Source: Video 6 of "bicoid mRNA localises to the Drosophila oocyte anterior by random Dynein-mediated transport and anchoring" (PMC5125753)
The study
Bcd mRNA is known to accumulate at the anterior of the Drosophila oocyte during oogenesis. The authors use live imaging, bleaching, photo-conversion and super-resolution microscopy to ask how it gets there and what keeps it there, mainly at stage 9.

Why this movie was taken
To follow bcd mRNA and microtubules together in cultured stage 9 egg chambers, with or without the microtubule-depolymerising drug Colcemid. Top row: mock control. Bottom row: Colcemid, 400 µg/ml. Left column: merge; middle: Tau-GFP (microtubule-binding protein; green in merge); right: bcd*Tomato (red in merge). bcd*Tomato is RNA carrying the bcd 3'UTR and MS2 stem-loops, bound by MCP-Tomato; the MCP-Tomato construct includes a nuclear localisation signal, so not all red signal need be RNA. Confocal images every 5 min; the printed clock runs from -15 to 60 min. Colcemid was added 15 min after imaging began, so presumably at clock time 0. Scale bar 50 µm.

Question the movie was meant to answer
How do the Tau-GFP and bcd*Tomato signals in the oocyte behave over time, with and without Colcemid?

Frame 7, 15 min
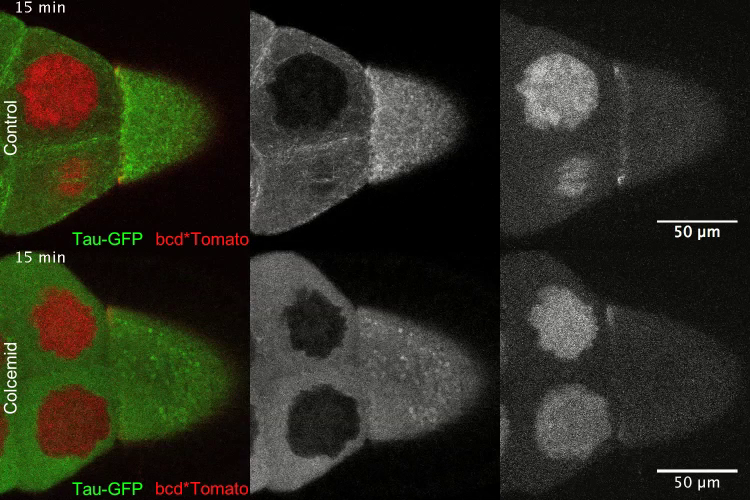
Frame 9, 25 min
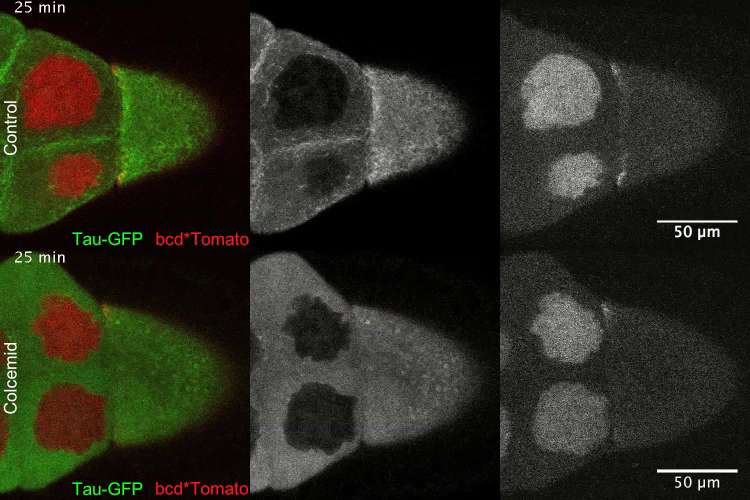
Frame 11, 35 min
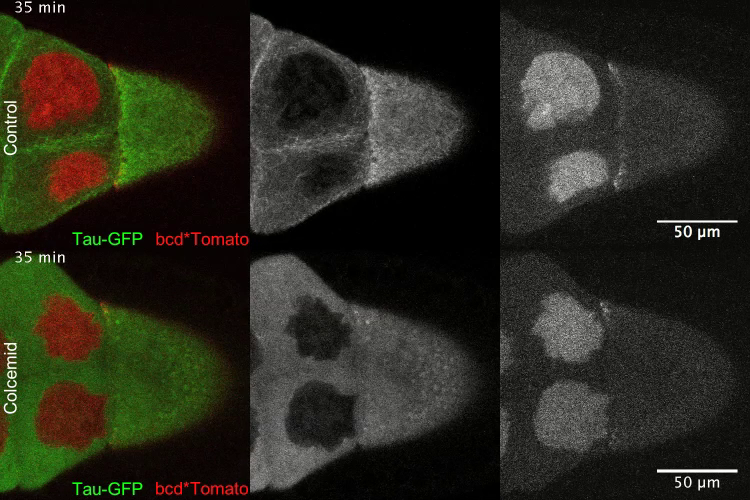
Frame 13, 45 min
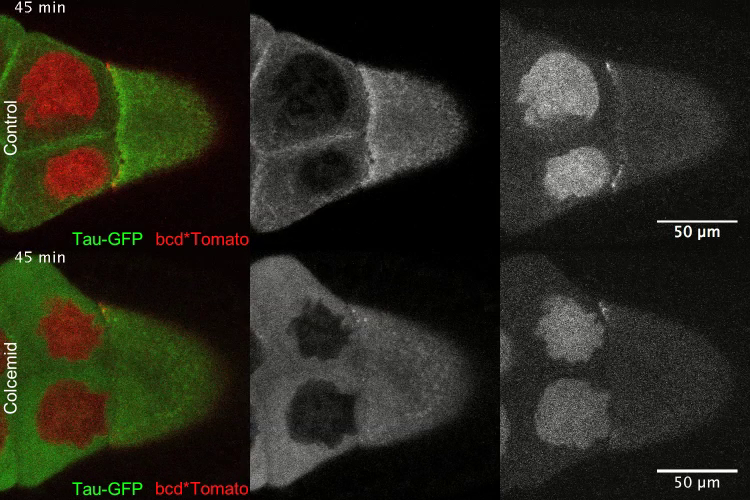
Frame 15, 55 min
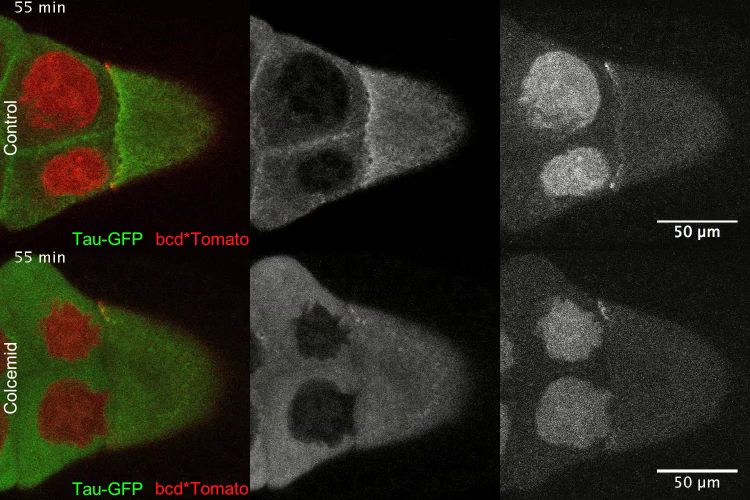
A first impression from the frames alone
Tau-GFP puncta survive Colcemid next to the retained RNA. Seen: a few bright Tau-GFP spots stand beside the RNA, clearest from about 20-25 min to the end, one overlapping it, while spots deeper in the oocyte fade. Established: Patronin/Shot foci at the oocyte cortex hold drug-resistant minus ends and gather Tau-GFP in Colcemid (PMC4943857). Inference: short microtubule stumps could help hold the RNA, which would change the meaning of microtubule-independent anchoring. They could equally be vesicles or yolk.

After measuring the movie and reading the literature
Microtubule-binding dots outlast the drug beside bicoid RNA
In the one drug-treated fly oocyte filmed, three bright dots of a microtubule-binding protein remain at the front corner where bicoid RNA is held, but only one of the three lies on the RNA, and the paper itself already raised, imaged and judged unlikely the idea that such dots anchor it.

What cannot be tested here comes first: no Patronin, Shot or tubulin label, no Tau-free control and no way to remove the dots. Their identity and any effect on RNA are therefore untested in this movie.

What is seen comes from one Colcemid-treated oocyte. Between 5 and 10 min the anterior Tau-GFP band and mesh vanish. Three dots then stand out at the upper anterior corner. Against a 99% null level from random deep sites, they exceed it in 6 of 8, 6 of 7 and 10 of 11 frames; all three do so together in 4 of 7 frames. Bleed-through is excluded, because strongly red nuclei are dark in green. The bright band hides the corner before drug, so survival of individual dots is not shown.

Fading elsewhere is real but incomplete. One deep spot drops from about 72 to 32-36 grey levels, and posterior counts fall from 8 to 2-3. Yet another posterior spot lasts to 40 min, and faint deep spots are present at 50-60 min.

Only one of three dots lies on RNA, within about 2 pixels of its peak in 8 of 8 frames. The others are 11-18 pixels away with little red. With three dots, one such overlap has roughly an 8% chance under uniform placement, more if both favour the anterior edge. Control and lower-corner comparisons were not informative.

The nearest identity is known: in colcemid, Tau-GFP gathers in cortical Patronin foci that hold stable minus ends (PMC4943857). I give 55% that at least some of these dots are such foci. Two of the three are not shown to be cortical, and vesicle or yolk-like bodies remain a serious rival.

The source already contains the idea. It says stumps may persist after Colcemid and could anchor bcd RNA, then reports a correlation of 0.1 with Patronin and similar results with Tau in Colcemid. Figure 4F-G and Figure 4-figure supplement 1 show this; in the latter, Tau dots lie mostly beside RNA, with a few overlaps. The authors judge minus-end anchoring unlikely, and one overlap in three does not overturn that. Figure 4A, Figure 3 and Figure 1-figure supplement 1 add no Tau-dot analysis.

Two of two other movies opened lack Tau, so repetition was not testable. What is left as new is the 30-50 min persistence of three dots in one corner of one oocyte, and a weak possibility that a minority of RNA sits on one of them.

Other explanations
1. Vesicles or yolk-like bodies that take up Tau-GFP or autofluoresce, about 35%. FOR: similar bodies before drug; some deep ones persist; B and C not shown to be cortical. AGAINST: longest-lasting bright spots are at the corner; C, D and E have little red, which argues against broad autofluorescence only.
2. The foci are the main anchor of the RNA, about 7% (a question of function, separate from identity). FOR: A sits on the RNA peak in 8 of 8 frames, where that zone is 2-3% of the corner area. AGAINST: only 1 of 3 spots; with three spots at least one would fall there by chance about 8% of the time, more if both signals favour the anterior edge, and the 8 frames follow one spot so are not independent. The lower corner has little RNA late and no clear lasting Tau spot, but its RNA was already falling in frames 1-5 (5687 to 919), so it decides nothing.
3. Unmasking and focus drift explain when the spots appear, about 35% as a contributor: the bright band hid the corner and the tissue moved (nucleus centroid about 12 px).
4. Bleed-through or compression, under 3%.

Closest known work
PMC5125753 (source, opened): same markers, drug and hypothesis, already tested. Differs only in 2 h feeding and higher magnification rather than an acute time-lapse. PMC4943857 (opened at keyword passages): Tau-GFP and EB1-GFP gather in cortical Patronin foci in colcemid and microtubules regrow from them; no bcd co-imaging in the passages read. Parton et al. 2011: cited by both, not found, not opened. PMC4580948: abstract only, model of cortical nucleation. Left as new: only the persistence of three spots over 30-50 min in one corner of one oocyte.

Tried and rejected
Green-red cross-correlation at the RNA focus: zero-shift r 0.45-0.69 in frames 1-6 and 0.26-0.56 in 7-16; shared edge geometry, not evidence of association.
Lower-corner comparison: RNA there falls before drug acts, and the later window includes nucleus.
Same detector on the control oocyte: 0 upper-corner spots in frames 10-16, but it cannot find spots against the bright anterior band and its hits lie mostly on that band, so this is not a valid absence.
Before/after survival count: not claimed. A Tau maximum does lie within about 1-2 px of the RNA peak in frames 1, 2 and 5, but continuity to A cannot be shown.
Distance to outer edge: did not support a lateral-cortical position for B and C; distance to the anterior face could not be measured.
My first-report ranges "4-9 sd" and the clean corner-versus-deep contrast were too tidy and are corrected.

